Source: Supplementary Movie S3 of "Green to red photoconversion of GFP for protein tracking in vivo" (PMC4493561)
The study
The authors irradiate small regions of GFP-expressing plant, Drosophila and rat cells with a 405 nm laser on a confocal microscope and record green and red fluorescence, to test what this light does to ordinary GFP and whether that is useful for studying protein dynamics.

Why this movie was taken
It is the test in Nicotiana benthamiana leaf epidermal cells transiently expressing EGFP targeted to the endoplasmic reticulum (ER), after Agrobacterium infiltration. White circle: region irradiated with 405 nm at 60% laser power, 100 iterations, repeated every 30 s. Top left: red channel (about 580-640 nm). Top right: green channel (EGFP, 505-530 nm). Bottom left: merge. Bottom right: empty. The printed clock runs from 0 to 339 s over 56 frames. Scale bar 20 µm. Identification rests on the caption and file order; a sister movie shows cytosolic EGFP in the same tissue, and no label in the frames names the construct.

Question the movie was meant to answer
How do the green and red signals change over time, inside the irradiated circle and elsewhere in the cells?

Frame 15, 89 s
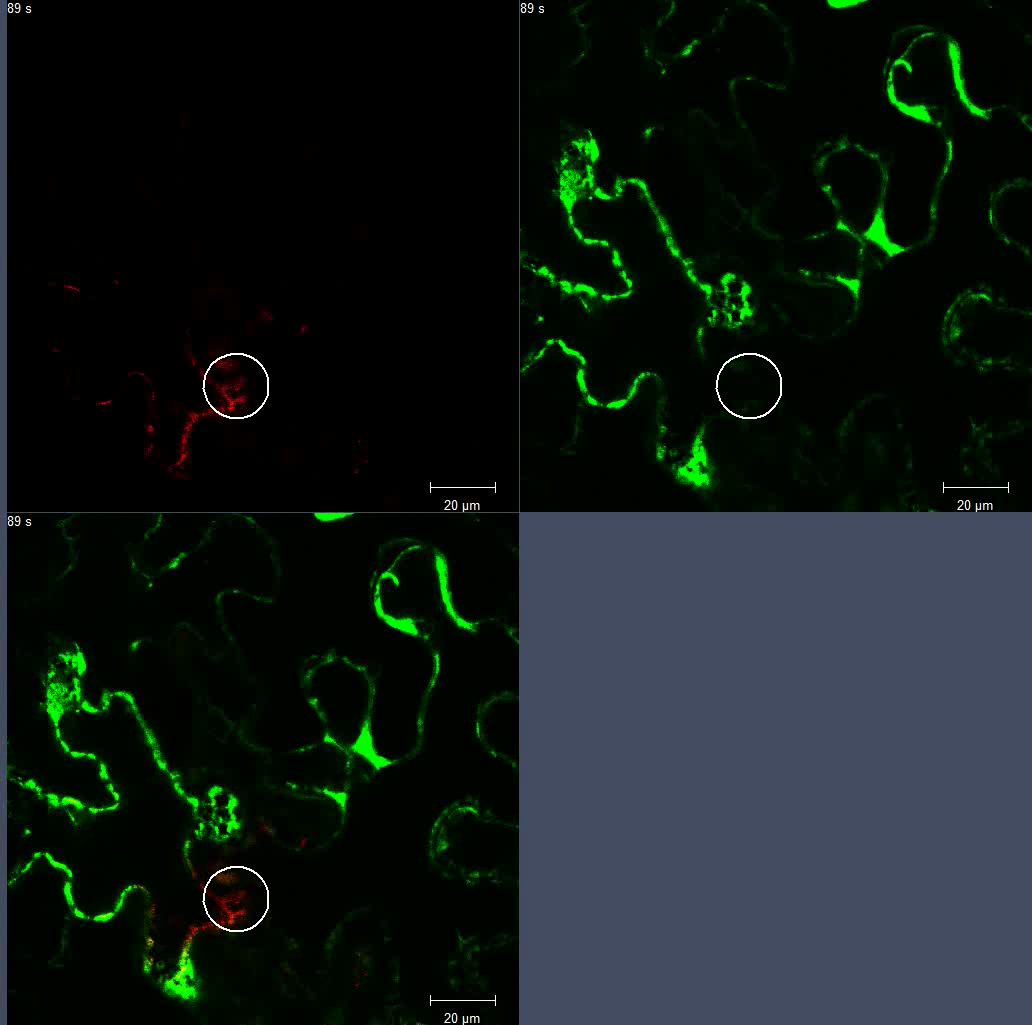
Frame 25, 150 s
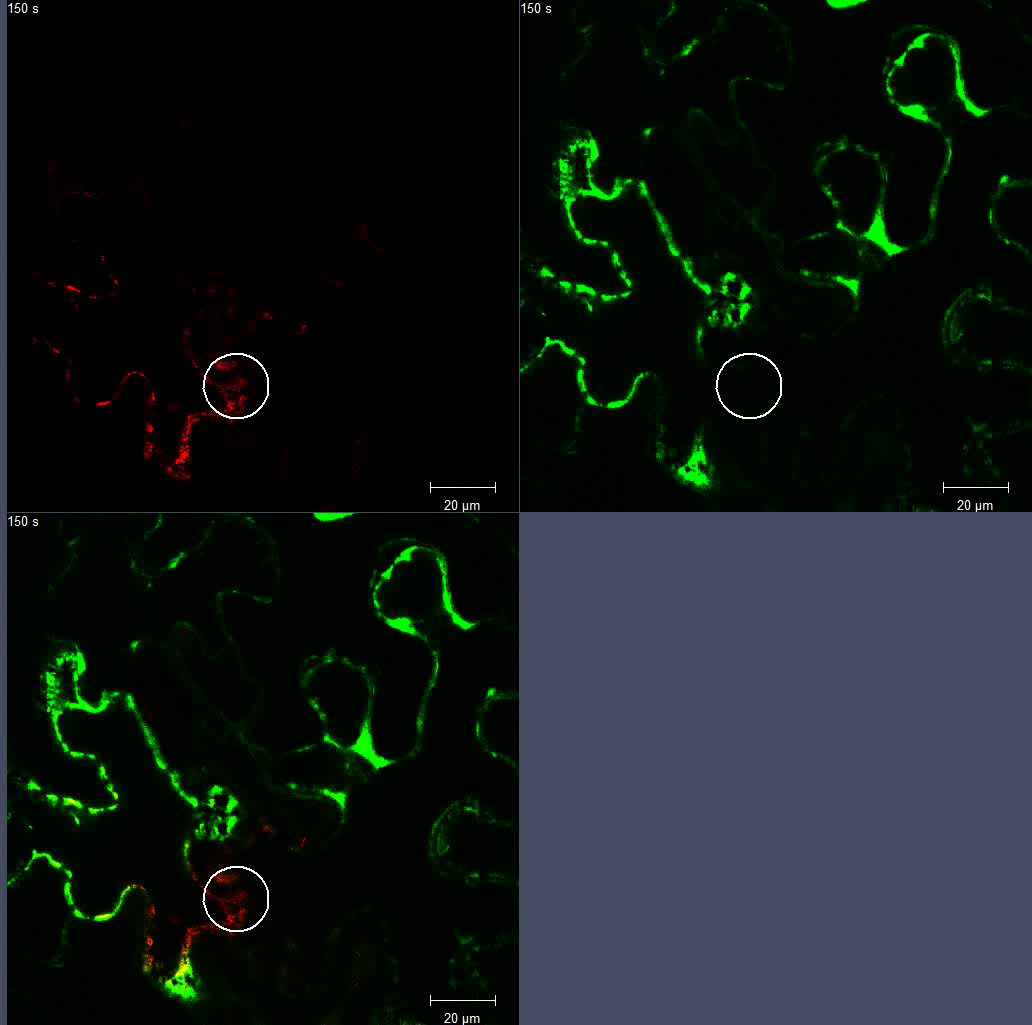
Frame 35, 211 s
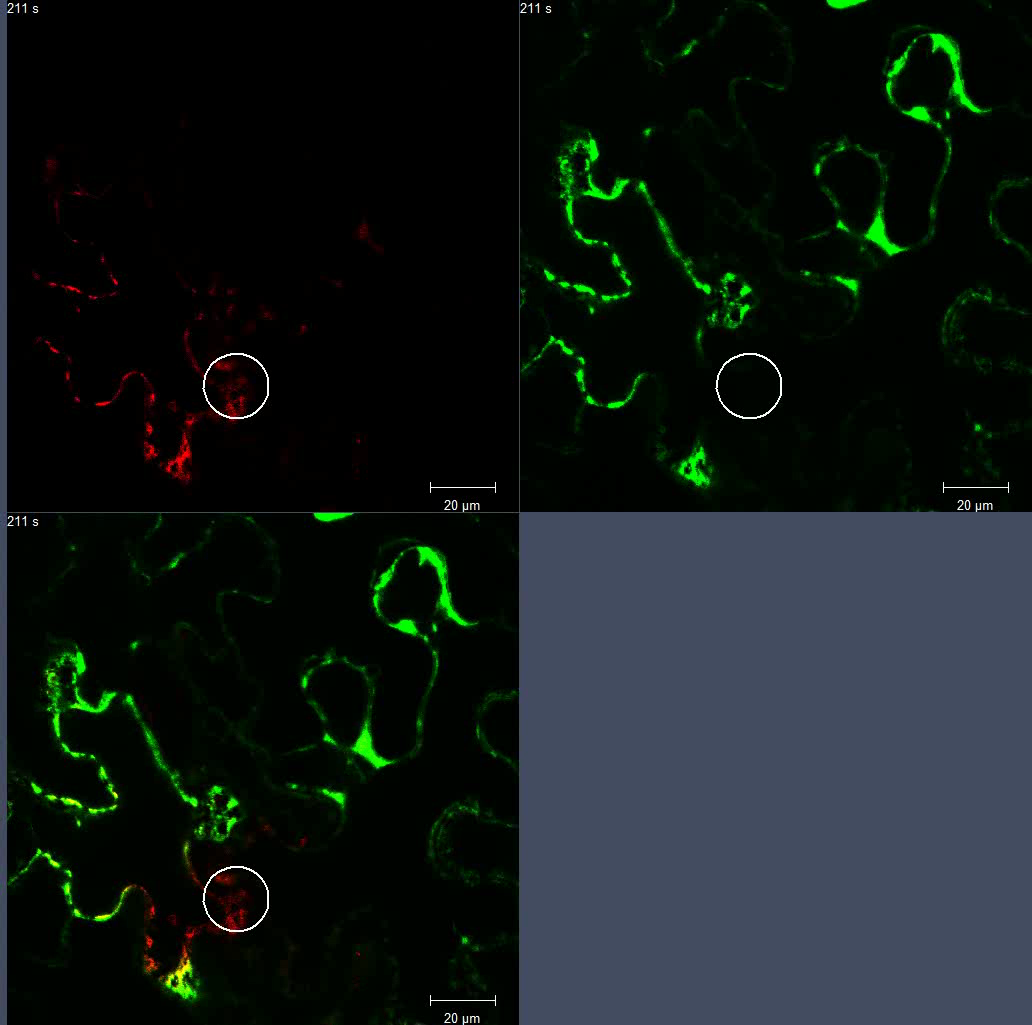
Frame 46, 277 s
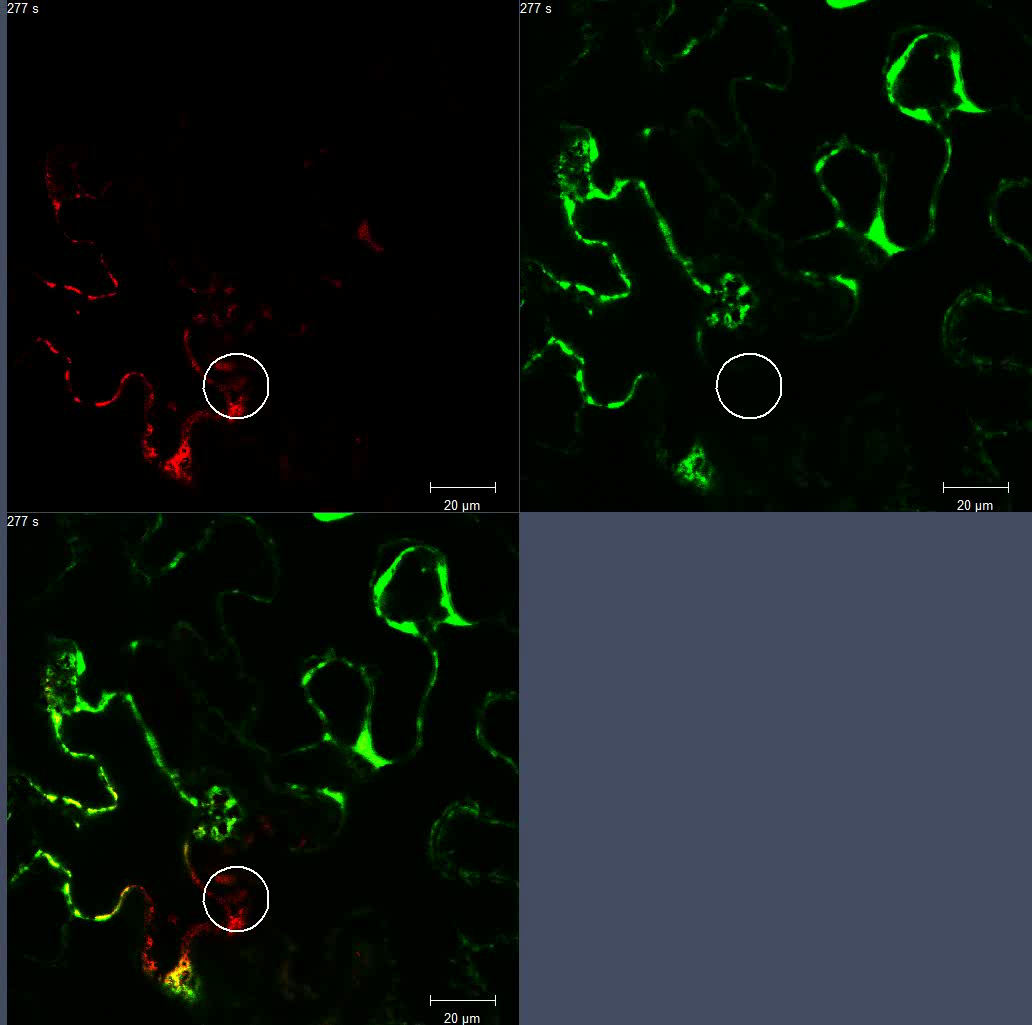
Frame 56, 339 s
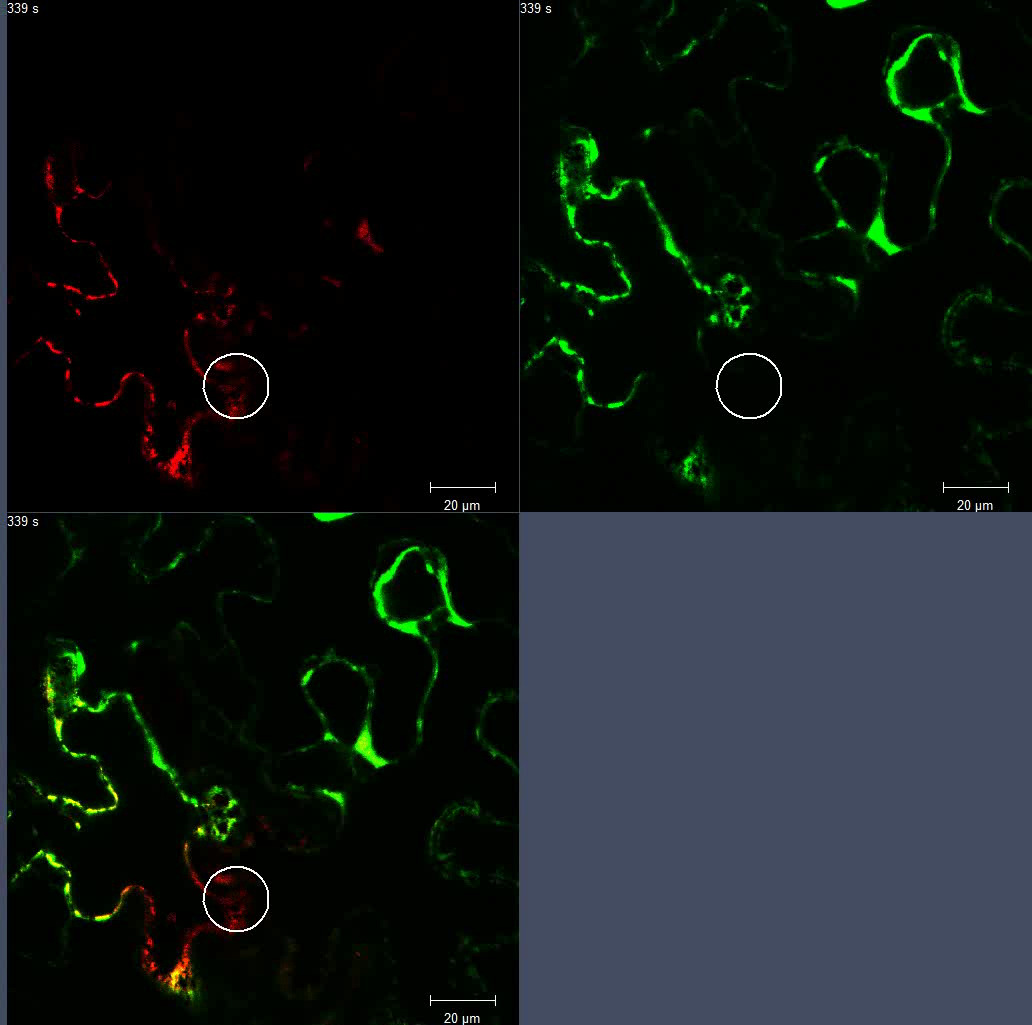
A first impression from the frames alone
A distant bright junction reddens progressively while other saturated structures hardly do. Seen: the junction has no red at the start, shows a faint red patch by about 150 s and strengthens to 339 s, keeping the junction's shape. A saturated loop farther away and a bright patch at the field edge stay almost red-free. Fixed bleed-through therefore fails. Established: EGFP can turn red-emitting under blue light with electron acceptors, and under low oxygen. Inference: the junction may have a much higher EGFP content hidden by saturation, a different redox or oxygen state, more stray 405 nm light, or a supply of altered EGFP from elsewhere.

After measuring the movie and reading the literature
Distant junction reddens, perhaps in a stray-lit cell
One bright junction about 60 µm from the laser spot slowly turns red, most likely because another part of its cell lies beside the spot and catches laser light, but the movie cannot prove that the altered protein travelled there.

What cannot be tested comes first. The movie has no membrane marker and one optical plane, so that the junction belongs to a second cell is inference. No front of red protein was seen moving, and the cause is untested.

The reddening is real in the one junction examined. It is about 60 µm from the circle, has no red until about 70 s and reaches 43 display units at 339 s while green declines. Pixels saturated in green throughout rise to 83 there, to 6.6 in the far loop and not at all in the edge patch, so a constant leak of green is excluded.

It is not the only place to redden. Strand, ring, two fragments and the arc beside the circle also gain red, and the published Figure 5a shows this more clearly than the compressed movie. Compression hides weak red, which exaggerates the junction.

The most likely reading, about 60%, is that stray or out-of-focus 405 nm light converted the near end of this cell and the product spread inside it. After the first dose the near arc kept 0.36 of its green and then gained red. Red is higher where green is higher. Matched pixels at the same distance in one other cell stayed near zero, 0.26 against 2.76. Junction red rose about equally across and between doses.

Several results count against it or weaken it. The outline has dim gaps little brighter than the gap to the target cell. The other cell lost more than half its green without reddening, so green loss does not prove a dose. The strand is less red than the more distant junction, one fragment reddens out of order, and the strand toward the far loop stays dark. Direct conversion at a very EGFP-rich junction therefore remains a serious rival, about 20%; the timing interval is too wide to exclude it.

Elsewhere in the paper, the cytosolic movie has 2 of 5 presumed non-target structures reddening and 3 of 5 not. Purified EGFP shows a broad halo that mixes diffusion and light spread. Figure 4d shows a neighbouring Drosophila cell clearly red outside the circle, and Figure 4e shows none in rat cells. The authors comment on none of this.

Nothing here needs unusual oxygen, redox state or passage between cells. The modest remaining point is a caution: red outside the target is not by itself evidence of movement between cells. Unsaturated images, a membrane marker and a z-stack of the dosed volume would decide.

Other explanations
1. Direct stray-405 conversion at the junction, made visible by high EGFP there (~20%, raised). For: red is higher in brighter green; Fig. 3 shows red rising with EGFP concentration up to ~30 µM; right-cell green loss shows distant signal falls; S1 has a wide halo. Against: no dose-locking detected, and the matched right cell is tenfold less red, but n=1 cell near the codec floor and the timing interval is wide.
2. Passage from the target cell, or the junction actually belonging to the target cell (~12% together). For: the target-to-blob gap (14) is barely darker than links within the outline (18); ER crosses plasmodesmata. Against passage: cited desmotubule limit 10.4 kDa, EGFP is ~27 kDa (established); GFP-GFP stayed in the primary cell in N. benthamiana (cytosolic and larger).
3. Imaging-light conversion at a very bright site (~4%). Against: edge patch 0 of 137 px mean red, and the authors saw none with 488 nm alone. Brightness above saturation is unknown.
4. Special oxygen or redox state (~3%). No measurement for it; other parts redden too.
5. Bleed-through or codec alone (~1%). Against: falling green, independent published stills.

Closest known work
Nearest: PMC4493561 (opened), the source. Same conversion and the same junction visible in Fig. 5a, and non-target cells reddening in Fig. 4d, both without comment. Left as new: only the time course and the reading that a second outline is labelled off-target.
PMC3223184 (passages opened): Dendra2 and 405 nm conversion to track movement in Arabidopsis roots; no off-target case found in passages read.
PMC7405548, PMC6829896 (passages opened): EGFP redding chemistry, not spatial pattern.
PMC4749231 (passages opened): viral NSm moves along ER between cells, GFP-GFP does not.
PMC3943419 (passages opened): limited desmotubule passage.
PMC11520947 and PMC4575167 (search abstracts only): axially confined primed conversion; GCaMP conversion by blue light.

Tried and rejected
Bleed-through: rejected. Path continuity as proof of one cell: run, not decisive, withdrawn as shown. Green loss as proof of dose: weakened by the right cell. Dose timing: no locking detected, too wide to exclude direct dosing. Arrival order: suggestive only. S4 as a repeat: narrowed to 2 of 5 structures of unproven identity. Merge panel as a second readout: same timing split. True red/green ratio: not measurable. Literature searches found nothing closer.

